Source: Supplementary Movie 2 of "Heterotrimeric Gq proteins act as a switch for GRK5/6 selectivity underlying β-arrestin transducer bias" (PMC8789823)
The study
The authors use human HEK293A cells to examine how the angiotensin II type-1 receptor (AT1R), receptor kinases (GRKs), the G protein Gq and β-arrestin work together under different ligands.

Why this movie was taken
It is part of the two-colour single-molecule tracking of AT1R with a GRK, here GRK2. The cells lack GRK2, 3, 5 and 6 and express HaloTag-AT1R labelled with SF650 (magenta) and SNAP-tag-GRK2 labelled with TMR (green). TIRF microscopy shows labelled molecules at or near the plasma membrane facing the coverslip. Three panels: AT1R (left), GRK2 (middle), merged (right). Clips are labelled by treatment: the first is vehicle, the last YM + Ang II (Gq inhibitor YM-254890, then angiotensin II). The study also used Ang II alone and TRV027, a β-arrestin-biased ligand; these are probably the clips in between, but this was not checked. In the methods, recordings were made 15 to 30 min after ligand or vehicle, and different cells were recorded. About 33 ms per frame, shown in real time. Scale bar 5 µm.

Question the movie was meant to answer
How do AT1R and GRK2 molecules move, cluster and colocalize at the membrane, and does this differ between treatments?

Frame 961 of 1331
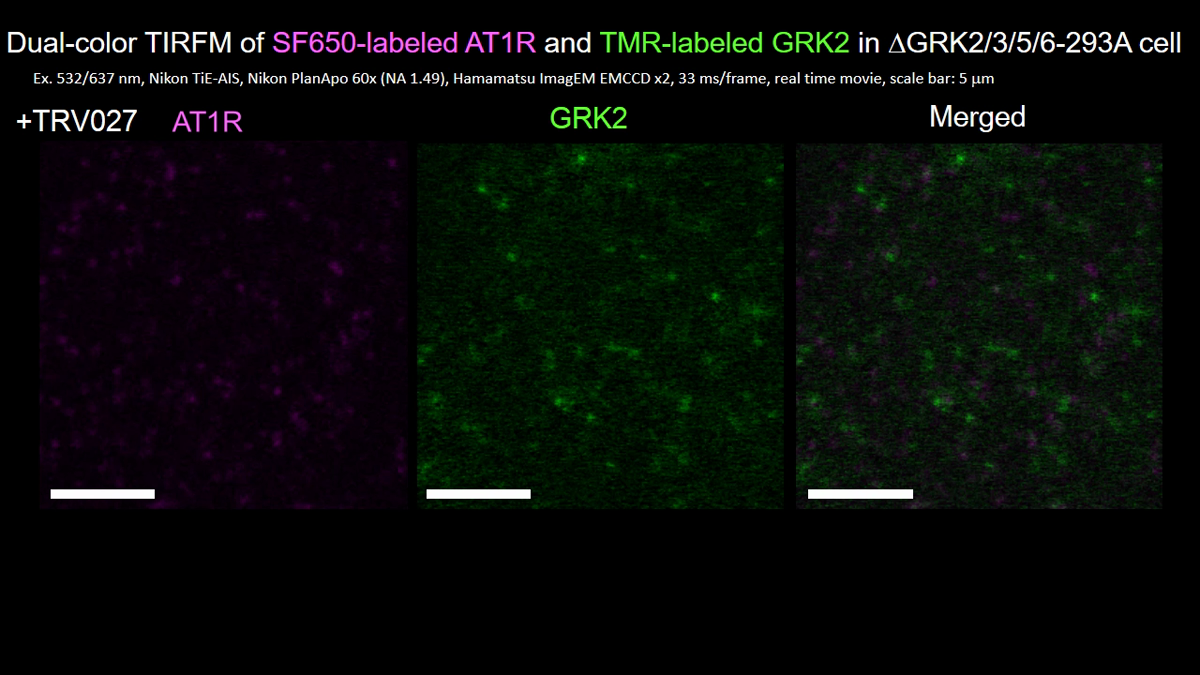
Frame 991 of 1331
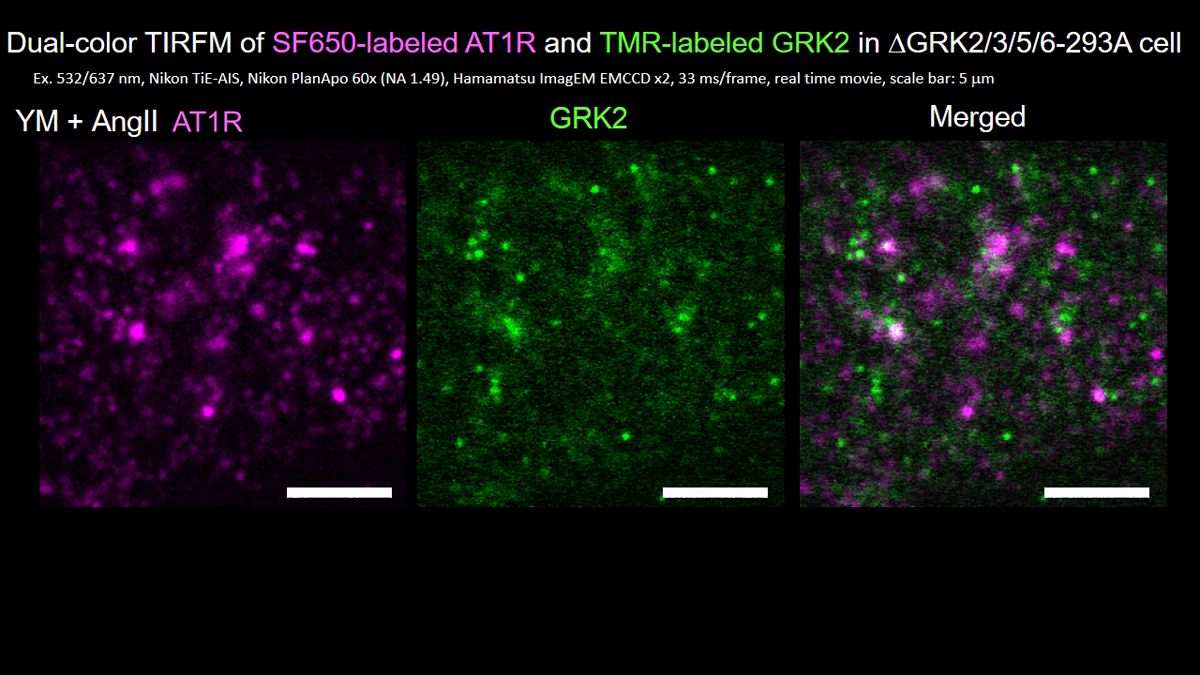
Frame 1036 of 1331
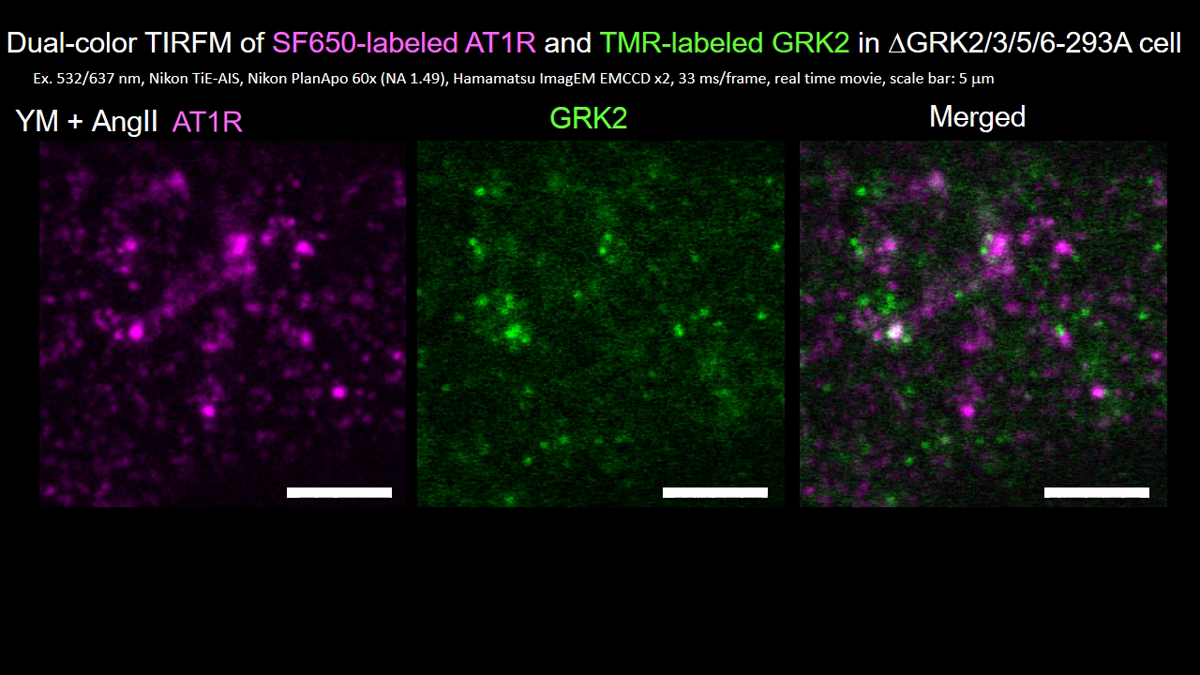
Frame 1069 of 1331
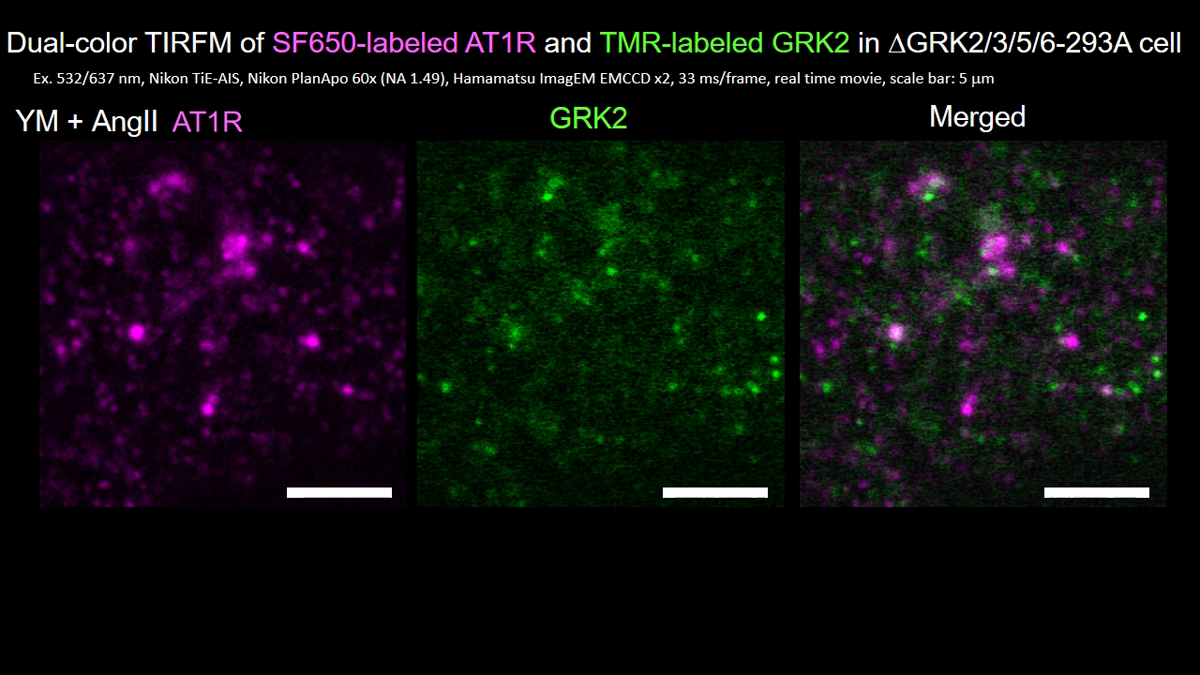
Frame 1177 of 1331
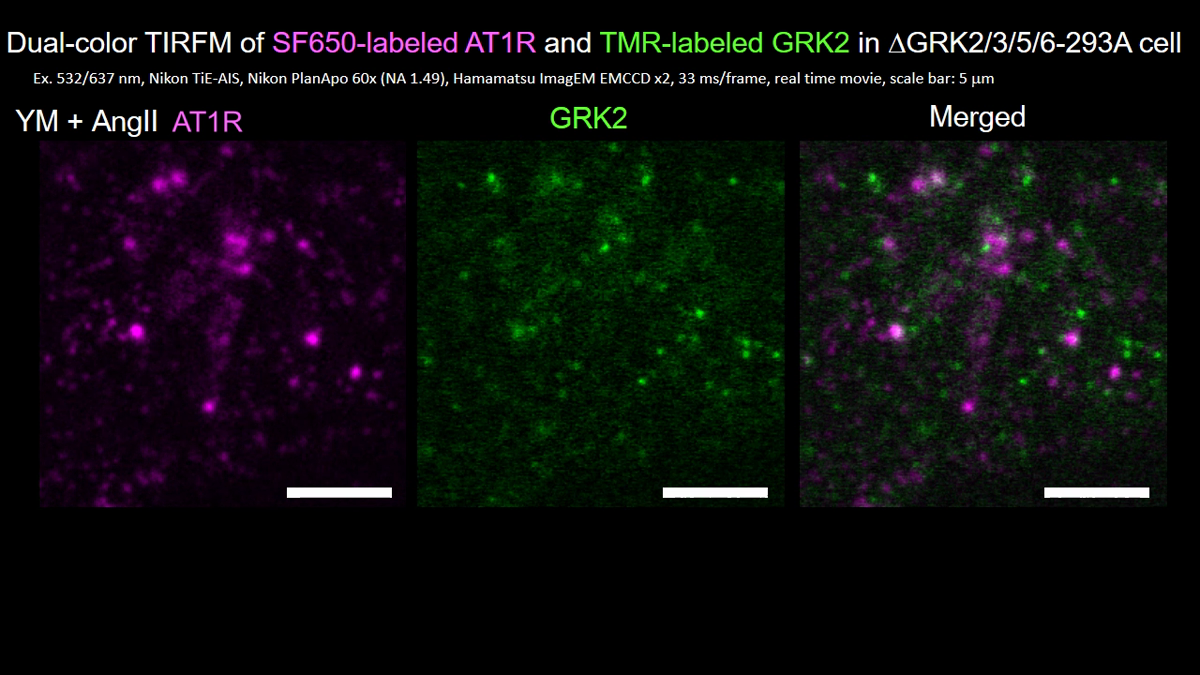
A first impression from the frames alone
A transient AT1R band seems to be followed by GRK2 lined up along the same path. Frames: a faint AT1R band links the two clusters at 1030-1036 and has largely faded by 1067-1069. GRK2 signal then runs along about the same diagonal at 1069 and more clearly at 1104. The notes describe the AT1R band but not the GRK2 line. Inference: a tubular receptor-bearing membrane could carry Gβγ or lipid that recruits GRK2 after the receptors have moved on. A membrane ridge nearing the glass could also show both proteins, but it should brighten them together.

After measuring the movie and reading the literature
Receptor strand is real; kinase line is doubtful
In one cell a strand of angiotensin receptor fades and partly returns within seconds, and a brief, patchy kinase signal appears on about a quarter of its path afterwards, but this happened once and did not recur, so it is more likely coincidence than recruitment.

The first reader saw a receptor strand fade and GRK2 line up on the same path. The strand is real. The GRK2 line is only partly there, once, in one cell, and what links the two cannot be tested in this movie because it has no membrane dye, endosome marker or Gβγ reporter.

In the Gq-blocked, Ang II-treated cell, AT1R forms a diffuse strand about 6 µm long between the central cluster and the cluster shared with GRK2. Beside the shared cluster its contrast falls from 48 to about -1 by 1096-1110 and returns to 24 by 1250-1288; 0.1% of random segments lose as much. Frame-wide bleaching is about 26%, and bleached receptors would not return. The upper part stays as a patch. A sheet or tubule moving in and out of the evanescent field would do this (inference).

GRK2 at 1069 is not a line: full-line contrast is 1.4, and the eye joins one stationary spot to neighbours beside the path. Such spots are no denser than in random strips (5 against 3.1, 22%). In the lower 1.3 µm, however, a faint GRK2 signal does appear after the AT1R loss. It is patchy (17, 5, 30, 9, 4 in successive samples, then another bout). Its rise over 1096-1110 is matched by 1.1% of random segments, or 3.5% in any later window; timed to each segment's own AT1R drop, by 0.4%. This last figure counts against coincidence, but site and time were chosen by eye.

If departing receptors left a mark, loss of AT1R should predict gain of GRK2 elsewhere. It does not: r is -0.07 over 4,000 segments, none of about 47 large drops in this cell is followed by a comparable GRK2 rise, and in none of seven other clips is the mean kinase change after large drops positive. Many of those drops are probably moving spots, so the test is imperfect. The AT1R return at the end brings no GRK2, and the clip stops before a second fade.

The paper analyses spots and diffusion states; the text and figures checked, including Supplementary Figs 10-13, show neither strand nor sequence. It reports no rise of slow GRK2 with Ang II+YM, though colocalized AT1R there is more often immobile. The nearest opened work shows GRK2 recruited to membrane apart from receptor clusters, not a receptor-then-GRK2 order. I judge coincidence most likely (about 68%), a local membrane change next (15%), and recruitment by the vacated path about 10%.

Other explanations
(a) Local change of membrane height, adhesion or access near the glass: fits the AT1R strand and the small standing GRK2 excess on the line (5.5 before the event). A simple ridge should brighten both channels together, yet the lower segment is anti-phase. About 15% for the sequence; quite possible for the AT1R strand alone. No membrane dye.
(b) Departing receptor membrane leaves Gβγ or lipid that recruits GRK2: fits the order and the 0.4% local timing. Against: one event, no recurrence, intermittent signal, no general relation, a Gq-blocked cell in which the paper reports no rise of slow GRK2. About 10%.
(c) Display or processing artefact: fading is not bleaching, registration is good, stills lie outside the event. The methods include a two-frame running average that could spread a fast molecule's streak; whether it was applied to this movie is not stated. About 7%.

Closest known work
Nearest opened paper: PMC7041944 (opened at GRK2 and TIRF passages). Same: live TIRF separates GRK2 recruitment to receptor clusters from recruitment to the surrounding membrane, with a Gβγ route. Differs: opioid receptors, cross-linked clusters, no strand, no receptor-then-GRK2 order. What would be left as new is only that order along a vacated path, which is not established here.
PMC8789823 (source, opened): same movie; AT1R-GRK2 co-clustering at immobile domains; no strand or sequence.
PMC11228049 (opened at passages): V2R-β-arrestin carries Gβγ to endosomes; a possible mechanism, not GRK2 on tubules.
PMC11220067 (opened at passages): GRK2/3 rely on free Gβγ; cites the AT1R shift to GRK5/6 under YM, which argues against strong GRK2 recruitment here.
PMC5179261 and PMC8353527 (abstract openings only, not opened): endosomal recycling tubules carry membrane cargo; neither concerns AT1R or GRK2. Searches in checks gave nothing closer.

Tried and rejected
Bleaching as the cause of the AT1R fade (near-total local loss against ~26% frame-wide, then recovery). Misregistration (1-2 px). Repeated stills (outside the event). Line lag correlation (0.80 at +90 frames, but 7.8% of random lines reach the same maximum; slow trends inflate it). The first clip-wide lag analysis merged the Ang II and TRV027 clips and included scale bars; it is replaced by a check, with clips split and bars masked. Uniqueness of large AT1R drops: rejected, since drops of 40 or more also occur elsewhere (3 of 500 segments in Ang II with GRK2, 22 of 500 in vehicle with GRK5). Only every third native frame was available.

